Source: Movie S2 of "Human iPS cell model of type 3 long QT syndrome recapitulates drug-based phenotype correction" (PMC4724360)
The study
The authors made human induced pluripotent stem cells (hiPSCs) by retroviral reprogramming of skin fibroblasts from a patient with type 3 long QT syndrome, who carries a heterozygous p.R1644H mutation in the cardiac sodium channel gene SCN5A. They put these cells, and cells from an unrelated healthy donor, through cardiac differentiation protocols to study their electrical properties and drug responses.

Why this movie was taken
It is part of the basic description of the patient cell line. Clusters of undifferentiated R1644H hiPSCs were plated on a confluent layer of END-2 feeder cells, a co-culture method for inducing differentiation towards heart muscle cells. The caption calls the filmed object an embryoid body (EB). The view is transmitted light, with no fluorescent marker described and no drug mentioned. Single panel, 41 frames, 680 by 512 pixels. The day of differentiation, frame interval, magnification and scale are not given, and no labels are visible in the first and last frames.

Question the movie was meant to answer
What, if anything, changes or moves in this differentiated culture over the recording, where, and with what pattern in time?

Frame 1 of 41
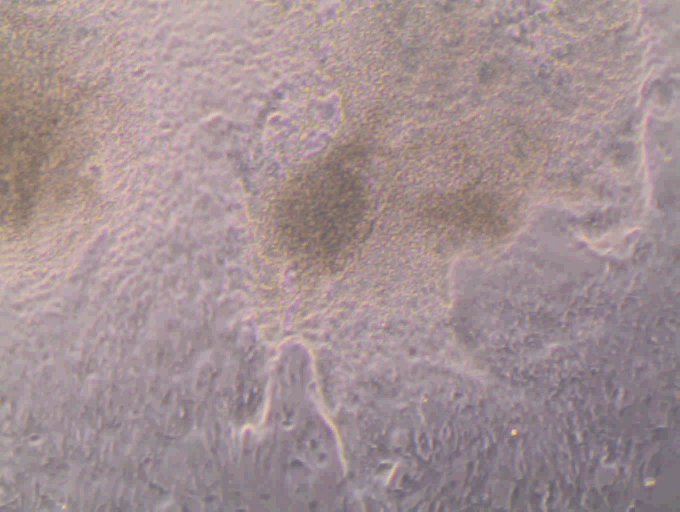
The hiPSC clusters have grown into a thick, mixed tissue on their END-2 feeder layer. Several compact mounds, dense enough to absorb much of the transmitted light, rise from a thinner sheet of outgrowth, and flatter, elongated cells, probably feeders or spread derivatives, fill the surrounding area. END-2 cells are visceral endoderm-like. In other co-culture work, their secreted factors, and their removal of insulin from the medium, steer pluripotent cells through mesoderm toward cardiomyocytes, usually in patches among other cell types.

Such cardiomyocytes typically fire on their own: pacemaker currents depolarize the membrane, sodium and calcium channels drive the upstroke, calcium entry triggers sarcoplasmic reticulum release, and myofilaments shorten. Gap junctions spread the impulse so that a patch contracts together. R1644H is known to impair inactivation of Nav1.5, leaving a late sodium current that prolongs repolarization, but it should not by itself prevent contraction.

The recording therefore tests whether patient cells have formed working, coupled muscle. The central mound, bordered by a sharp margin and a cleft-like or cystic area, is the candidate. A single still cannot reveal whether it is relaxed or contracted, and density alone does not identify cardiomyocytes; rhythmic, local shortening would.

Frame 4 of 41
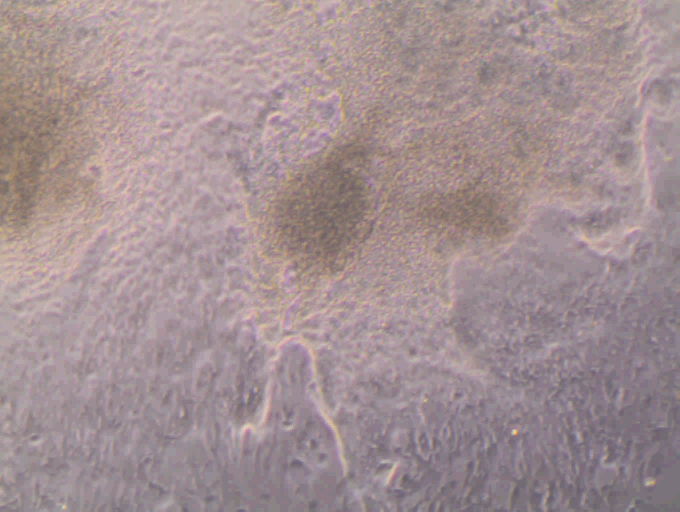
The central mound is at rest, but the culture is not: another piece of the tissue contracts in frame 4. At the far end of the outgrowth sheet, beyond the neighbouring dense patch and beside its ragged edge, the cells are drawn abruptly together, after at most a faint stir in frame 3. Tissue on both sides of this focus moves inward, and the sheet between it and the central mound is tugged slightly toward it. That fits local shortening better than stage drift, since the large dense mass and the feeder-like cells stay put.

Cardiomyocytes in this thin sheet have probably fired, with calcium entry and release driving their myofilaments. A narrow strip beside the central mound, on the side away from the neighbouring patch, also starts to shift in frame 4, by much less. The mound itself keeps its elongated outline, so it is relaxed or not yet visibly activated. Contraction is therefore not a property of dense tissue alone. Neither voltage nor calcium is measured, and the unknown frame interval gives no rate.

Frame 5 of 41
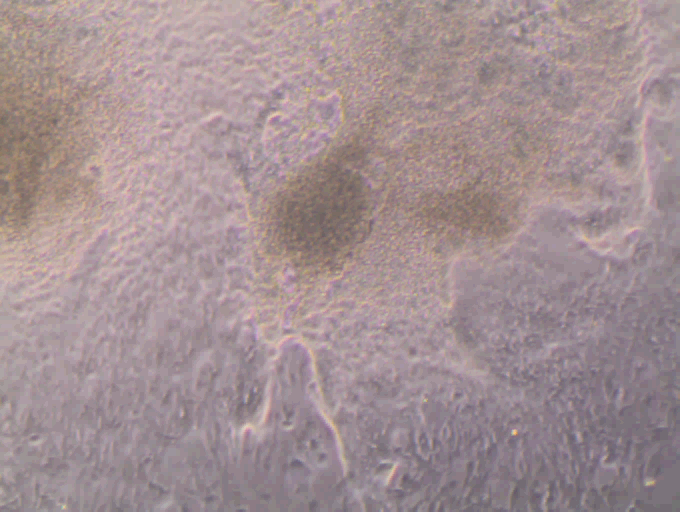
The central mound begins to contract, one frame interval after the far sheet. Its dense core changes from an elongated, slanting shape to a rounder, darker one and completes more than half of its shortening in this step. The flank away from the neighbouring patch is furthest advanced, while the margin facing that patch and the neck by the cyst-like area are about halfway. The far sheet is still held short, so the two regions now overlap in contraction.

This abrupt change fits muscle shortening far better than migration or growth. Probably an action potential has opened L-type calcium channels, calcium has risen and coupled cardiomyocytes have bunched and thickened the mound so that it passes less light. The tissue around it is pulled in too: the border of the cyst-like area and the tip of the fold below shift toward the mound, and the neighbouring patch follows slightly, while the large dense mass and distant feeder-like cells stay still. The delay after the far sheet would fit a conducted impulse, but one sequence cannot exclude two independent foci. The mound must return and repeat the movement to establish a beat.

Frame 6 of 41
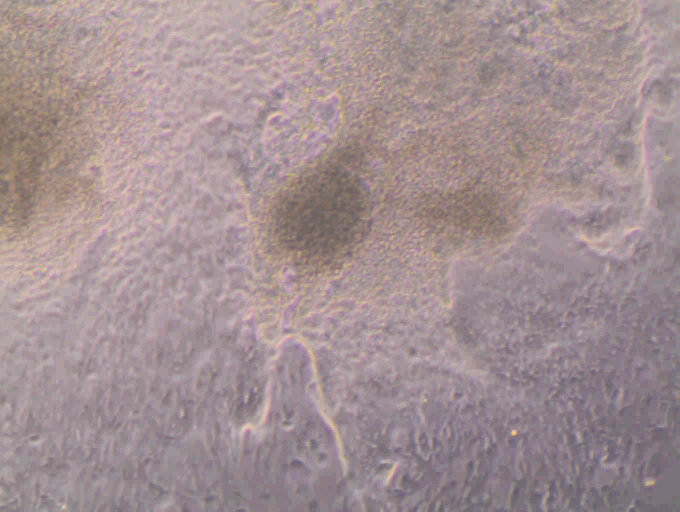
The central mound keeps shortening and comes close to its peak, adding roughly the last third of its shape change. Its core is rounder, wider and more evenly dense, and the neck and the margin facing the neighbouring patch now catch up with the flank on the other side. The load is visible: the border of the cyst-like area, the fold's tip and the sheet toward the neighbouring patch are drawn toward the mound, whereas the large dense mass and distant feeder-like cells do not move.

The far sheet has meanwhile relaxed about halfway, so it both started and began to recover before the mound. The sheet between them, first tugged toward the far focus, is now pulled back toward the mound.

In cardiomyocytes generally, force outlasts the electrical upstroke: calcium stays on troponin and cross-bridges keep cycling until SERCA and the sodium-calcium exchanger lower cytosolic calcium. That probably explains the mound's continued shortening. Late sodium current from R1644H could prolong the plateau, but without a frame interval or control it cannot be credited here.

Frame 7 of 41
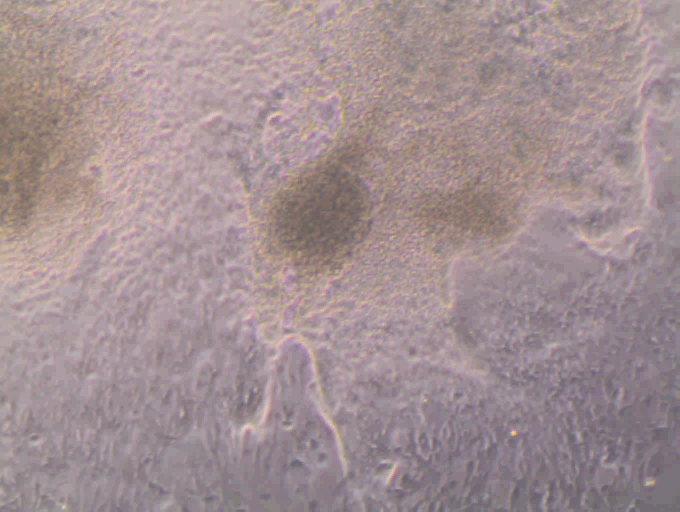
The central mound stays in its shortened shape, with almost no further tightening and no return to rest. Its core remains rounded and dense, so the movement has slowed from an abrupt onset to a near standstill, as muscle does around peak shortening. The far sheet, in contrast, is already most of the way back to rest.

At peak shortening in cardiomyocytes generally, cross-bridge force is balanced by the stretch of attached tissue, and movement stops before calcium has fully cleared. Here that load can be seen: the border of the cyst-like area, the tip of the fold and the sheet on the side of the neighbouring patch are held displaced toward the mound, while distant feeder-like cells are unmoved. The mound's longer hold may reflect more muscle, slower calcium removal or a different load from that in the thin sheet; the movie cannot say which. A lasting contracture or one-off shift of the mound would look the same so far, so only relaxation can settle whether this is a beat.

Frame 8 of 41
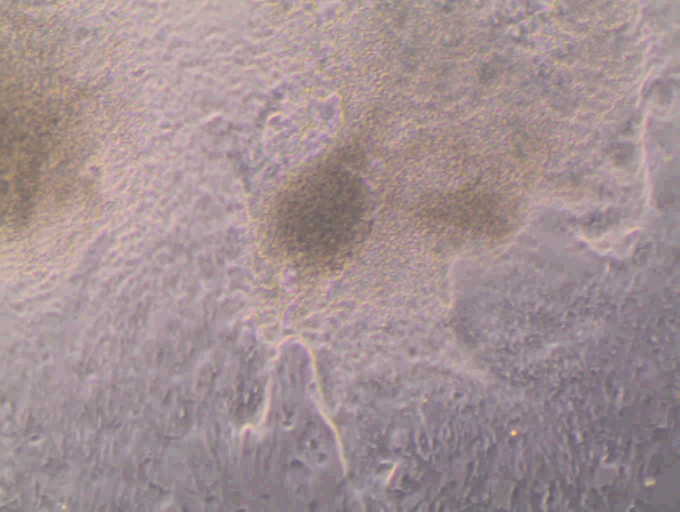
The central mound begins to relax, recovering nearly a third of its shape change in this interval. Its dense core, rounded and evenly dark while shortened, thins at the flanks and stretches back along the slant toward the neck beside the cyst-like area. The neighbouring tissue is released with it: the tip of the fold below and the sheet on the side of the neighbouring patch ease back, and so, more slowly, does the border of the cyst-like area. The large dense mass and distant feeder-like cells stay still, which argues against drift or a whole-field focus change. The far sheet is nearly at rest.

A return toward the starting shape makes a lasting contracture or one-off shift less likely. In cardiomyocytes generally, SERCA and the sodium-calcium exchanger lower cytosolic calcium, troponin releases it and cross-bridges detach. Here, recoil of the stretched surrounding tissue probably helps re-lengthen the mound. Calcium and voltage remain unmeasured, and recovery is partial, so a settled resting shape and a second contraction are still needed to show rhythmic beating.

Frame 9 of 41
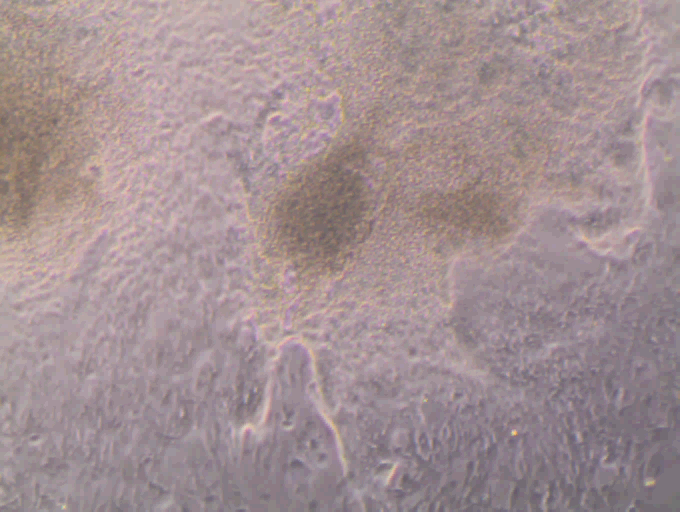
The central mound is still relaxing, and about two thirds of its shape change is now undone. Its core passes more light and looks grainier, and its dark area lies more along the original slant. The border of the cyst-like area and the fold's tip return with it, while the large dense mass and distant feeder-like cells stay still, so the change belongs to the mound and the tissue attached to it.

Most of the shortening came in one abrupt step, whereas re-lengthening now spans at least two intervals. That asymmetry fits muscle: an action potential can activate coupled cells almost together, but relaxation has to wait for calcium removal and cross-bridge detachment. Stem-cell-derived cardiomyocytes are often immature, with less developed calcium stores and slower reuptake, which may contribute here. Late sodium current could also prolong calcium entry, but the movie can't separate these causes. A settled rest and a second contraction have yet to appear.

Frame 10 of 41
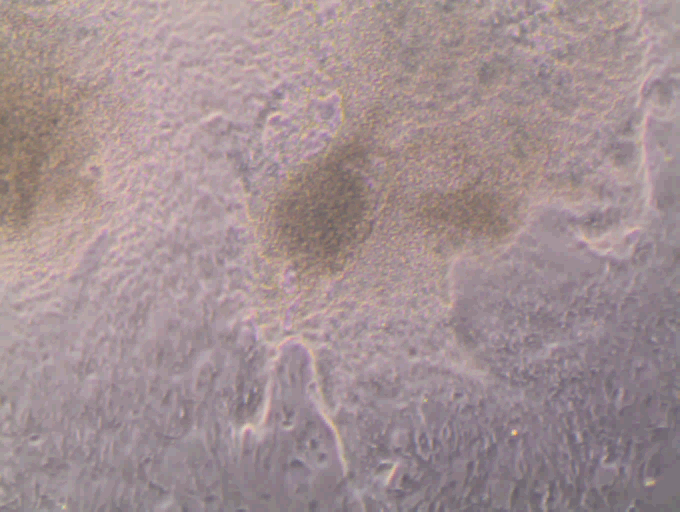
The central mound has almost stopped re-lengthening and is probably settling into rest. Its core still lies along the original slant and is perhaps slightly more drawn out toward the neck beside the cyst-like area. However, its margins hold position, and the change in grain is little more than flicker. The neighbouring patch and feeder-like cells remain still.

A slowing return fits late relaxation: in cardiomyocytes generally, the last cross-bridges detach as calcium falls toward its diastolic level, and elastic recoil weakens as the tissue nears its resting length. The mound has now gone through abrupt shortening, a brief hold and a slower return, so a single twitch is the best reading. The repolarization delay expected from R1644H can't be judged from this, because relaxation also depends on calcium handling and tissue load, and the time scale is unknown. Rhythm still rests on a second contraction.

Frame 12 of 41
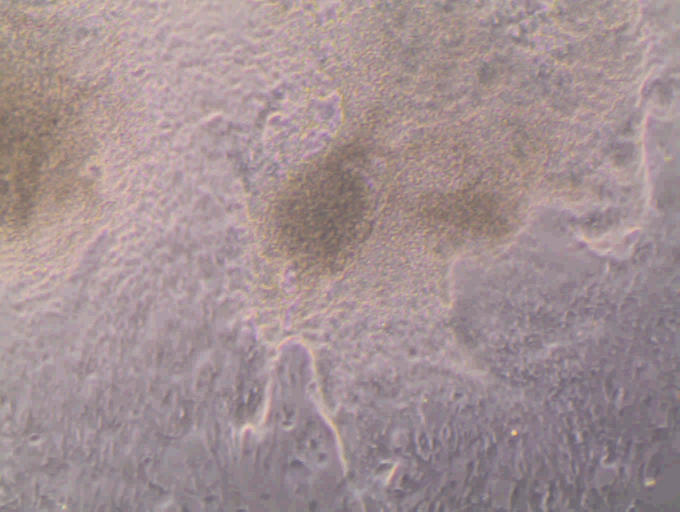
The central mound is now at rest, or so close to it that any remaining re-lengthening is too small to see. Its core keeps the slanting shape it had regained, its margins and the neck beside the cyst-like area hold position, and the fold below, the neighbouring patch and the feeder-like cells stay still. The slight change in grain within the core is no larger than flicker.

This supplies the settled rest that was missing, so the reading of one complete twitch is stronger. There is no sign of a second shortening or of a partial twitch interrupting the recovery. In spontaneously active cardiomyocytes generally, this mechanical pause is when pacemaker currents and sodium-calcium exchange drift the membrane back toward threshold, which is probably happening here but leaves no trace in transmitted light. Mechanical quiet does not rule out electrical activity, so early afterdepolarizations, a concern with late sodium current, can't be excluded.

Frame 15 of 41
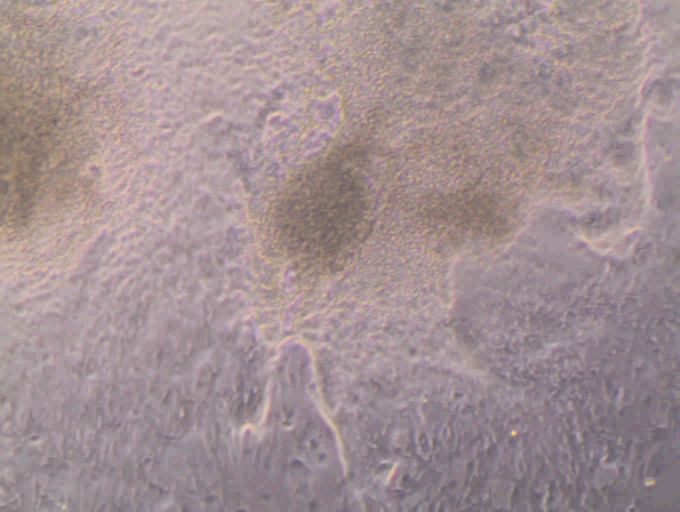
The central mound stays relaxed through these frames: its slanting core, its margins and the neck beside the cyst-like area hold position, with no second shortening. The rest has now lasted at least as long as the shortened hold, so the mound is not in sustained contracture or rapid, fused twitching.

The rest of the tissue is just as still. The far sheet, which shortened one interval before the mound, is also quiet, so both contracting regions fired once and then rested together. The large dense mass at the edge of the field did not move at any stage, and the neighbouring patch was only tugged slightly by the mound, with no later contraction of its own. Probably these areas hold few cardiomyocytes, or cells too poorly coupled or too firmly anchored to move visibly; an impulse crossing them without movement would be missed. Whether either active region will fire again remains open.

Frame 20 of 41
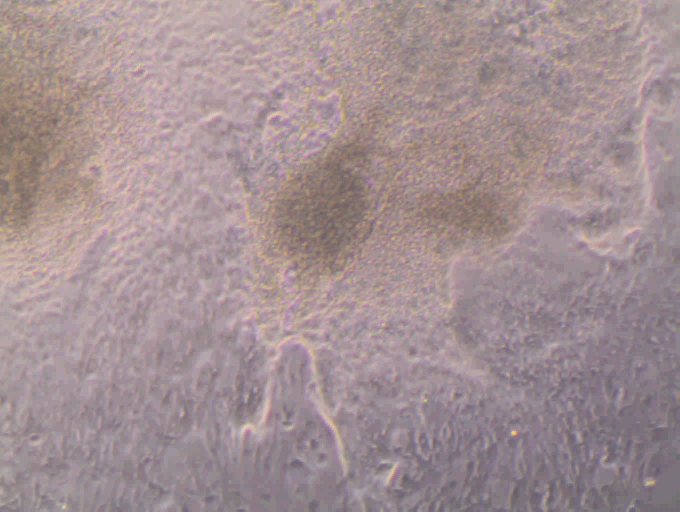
The central mound remains relaxed, with no second contraction in any of these frames. Its slanting core, margins and neck beside the cyst-like area hold position. The far sheet is equally quiet, and the feeder-like cells and the sheet bordering the large dense mass show only faint flicker, so no region is contracting out of turn.

The rest since frame 12 has now outlasted the whole twitch, from its onset at frame 5 to near-complete relaxation around frame 10. If the mound beats regularly, it therefore spends more of its cycle relaxed than shortened. In spontaneously active cardiomyocytes generally, the length of this pause depends on how fast pacemaker and sodium-calcium exchange currents bring the membrane to threshold, and on the electrical load from coupled, non-firing neighbours. A slow drift or a heavy load is possible here, but neither is measured. A single isolated twitch also remains possible, and the pause says nothing specific about R1644H.

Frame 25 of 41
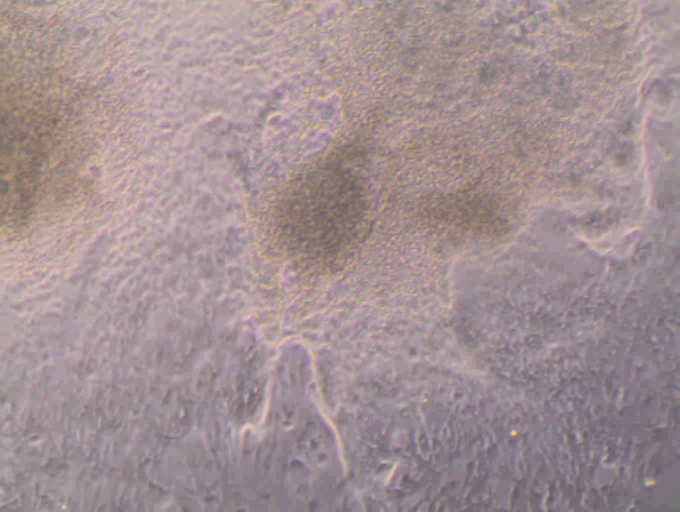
The far sheet contracts again in frame 25, while the central mound is still relaxed. After quiet frames and at most a faint stir in frame 24, the cells beyond the neighbouring patch, beside the ragged edge, are drawn abruptly inward just as they were in frame 4. The narrow strip next to the mound, on the side away from the neighbouring patch, shifts with them, and the sheet between the two regions is tugged lightly toward the far focus. The mound's core and neck keep their resting shape, and the large dense mass does not move.

The two far-sheet contractions are 21 frame intervals apart, in the same place and with nearly the same strength, which strongly suggests spontaneous beating by cardiomyocytes there. Probably pacemaker-like cells in or connected to this sheet have again reached threshold. If the mound is electrically coupled to it, it should follow within about one interval, as it did before. The long pause isn't evidence of prolonged repolarization, because it mixes action potential duration with the diastolic interval and neither is measured here.

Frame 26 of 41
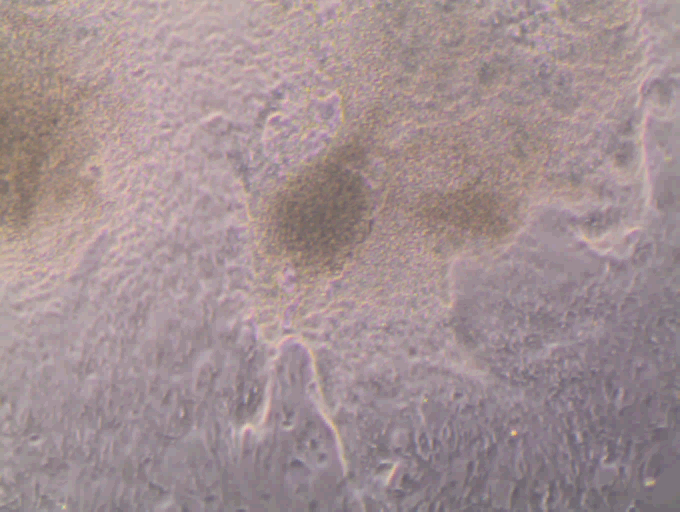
The central mound is contracting again, one frame interval after the far sheet, so both members of the first sequence have repeated in the same order. In a single step the mound's slanting core becomes rounder and more evenly dense and completes about two thirds of its shortening, and its margin facing the neighbouring patch draws in. The border of the cyst-like area, the fold's tip and the near side of the neighbouring patch are pulled toward it; the large dense mass and distant feeder-like cells hold still. The far sheet is still short.

Recurrence after a full rest strongly supports spontaneous beating by coupled cardiomyocytes. The repeated lag favours a shared electrical drive: either an impulse that starts in or near the far sheet and reaches the mound later, or a pacemaker elsewhere that reaches both. Two independent pacemakers would have to keep step by chance. The mound's onsets are also about 21 frame intervals apart, but one cycle can't show whether the rhythm is regular. The R1644H cells have evidently kept the machinery to contract; their repolarization remains unmeasured.

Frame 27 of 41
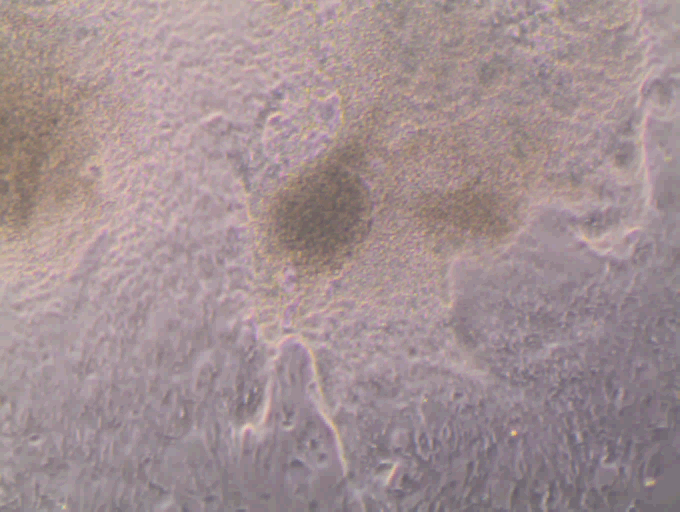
The central mound finishes most of its second shortening and comes close to peak, as it did two frames into the first. Its core is denser and rounder, and the border of the cyst-like area, the fold's tip and the near sheet are drawn further toward it. The far sheet has relaxed about halfway, so it again leads the mound in recovery as well as onset.

Both beats share an order within the mound too. The strip and flank on the side away from the neighbouring patch move first and are nearly complete at the mound's onset frame, while the margin facing the patch, the core and the neck are then only about half to two thirds advanced. If this order follows excitation, the impulse enters the mound from its outer flank, which is the side away from the far sheet, so it would not have come by the straight route past the neighbouring patch. I'd be cautious, because in other stem-cell-derived cardiomyocyte sheets the order of contraction need not match the order of excitation (PMC7511828), and fixed differences in anchoring or thickness could make the flank move first.

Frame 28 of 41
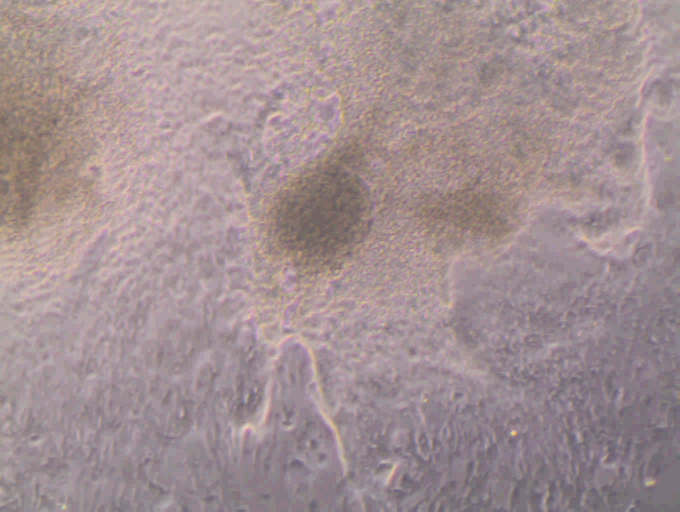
The central mound is holding its second contraction near peak, with almost no further tightening and no return to rest. Its core stays rounded and dense, and its flanks and the tissue it has pulled inward keep their positions. The far sheet is already most of the way back to rest, repeating its earlier, shorter twitch.

The first beat reached the same standstill two intervals after its onset, so the rising phase of the two twitches matches as closely as this frame spacing can show. Such repeatability suggests that a similar number of cardiomyocytes was recruited each time, with similar calcium release working against the same anchored tissue, although neither calcium nor force is measured. It also argues against the long rest having greatly changed the strength of the beat, but small differences would be missed. Relaxation is the phase more likely to reveal altered repolarization or calcium removal, and in the mound it hasn't visibly begun.

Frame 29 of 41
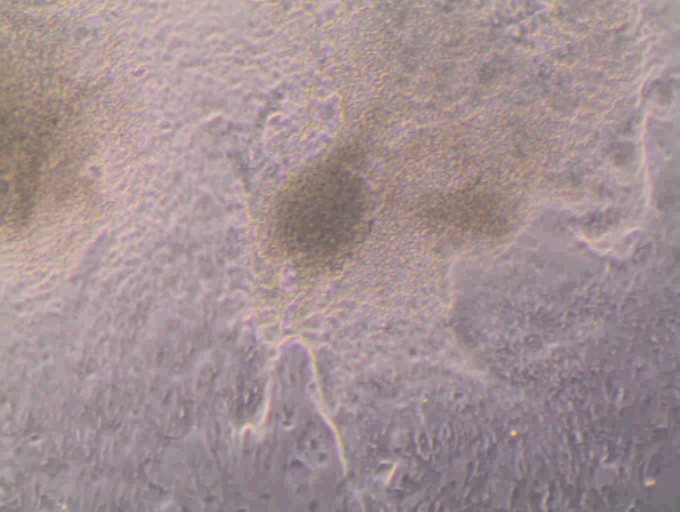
The central mound has begun to relax from its second contraction, undoing about a third of its shape change in this interval. Its core, rounded and evenly dark during the hold, passes more light at the flanks and draws out along its resting slant, while the margin facing the neighbouring patch loses its smooth, rounded edge. The border of the cyst-like area and the tip of the fold start to move back with it; the large dense mass and distant feeder-like cells do not move, so the mound itself is re-lengthening.

Relaxation became visible three intervals after onset in both beats (frames 5 to 8 and 26 to 29), so the shortened phase lasts about equally long each time, to within roughly a frame. Calcium removal and cross-bridge detachment are therefore probably running on a similar schedule in the two beats, with recoil of the stretched attachments helping. A markedly longer action potential in one beat might have extended its hold, and none is seen. However, matching beats could both be prolonged, so this doesn't test the R1644H effect without a control or time scale.

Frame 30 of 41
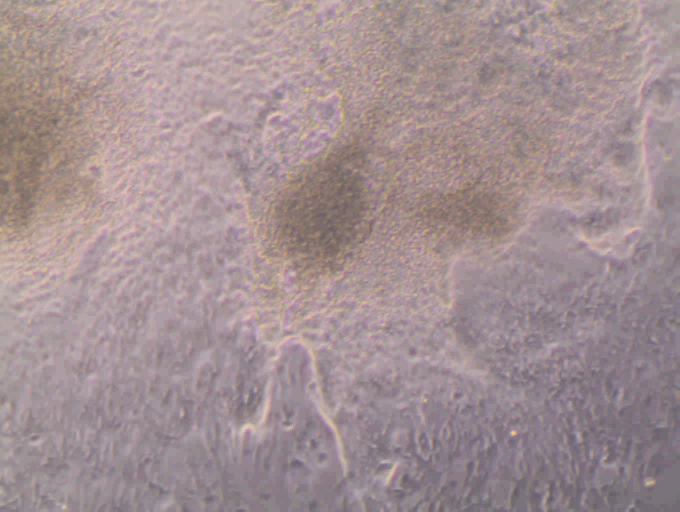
The central mound is clearly relaxing from its second contraction, with over two thirds of its shape change now undone. Its core loses the compact, rounded density it still had in frame 29, looks grainier, and draws out along the resting slant into the neck beside the cyst-like area. The border of that area and the fold's tip return with it, while the large dense mass and distant feeder-like cells are still, so this is recovery of the mound and its attachments.

This step is about as large as the one before, so the mound re-lengthens at a fairly steady pace once relaxation has begun. In cardiomyocytes generally, cross-bridges detach as calcium leaves troponin, and stretched attachments add recoil. That is probably happening here, though calcium isn't measured and the frame spacing is too coarse to resolve a slow start. The first beat was likewise still re-lengthening four intervals after onset, so the two recoveries remain similar. A settled rest hasn't yet been reached.

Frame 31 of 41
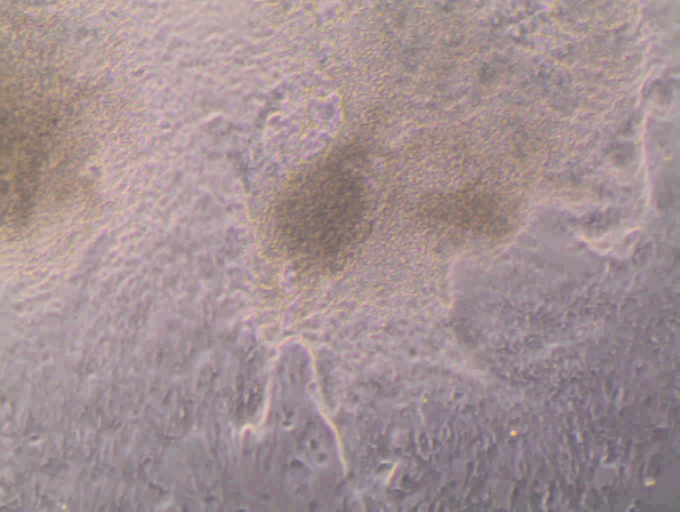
The central mound is in the last part of its second relaxation, and re-lengthening has slowed. Its core looks slightly paler and grainier than in frame 30, mainly toward the flank away from the neighbouring patch, but its slanting outline and the neck beside the cyst-like area barely move. That small change is close to flicker. The fold below and the feeder-like cells hold still.

The first beat had also nearly stopped re-lengthening five intervals after onset (frame 10), so the two twitches now match from onset through hold to late recovery, within about a frame. Most cross-bridges have probably detached, and elastic recoil is fading as the tissue nears resting length. Nothing visible suggests a second shortening interrupting this recovery, as a triggered aftercontraction might. However, afterdepolarizations too weak to move the mound would be missed, so this says little about late sodium current in the R1644H cells.

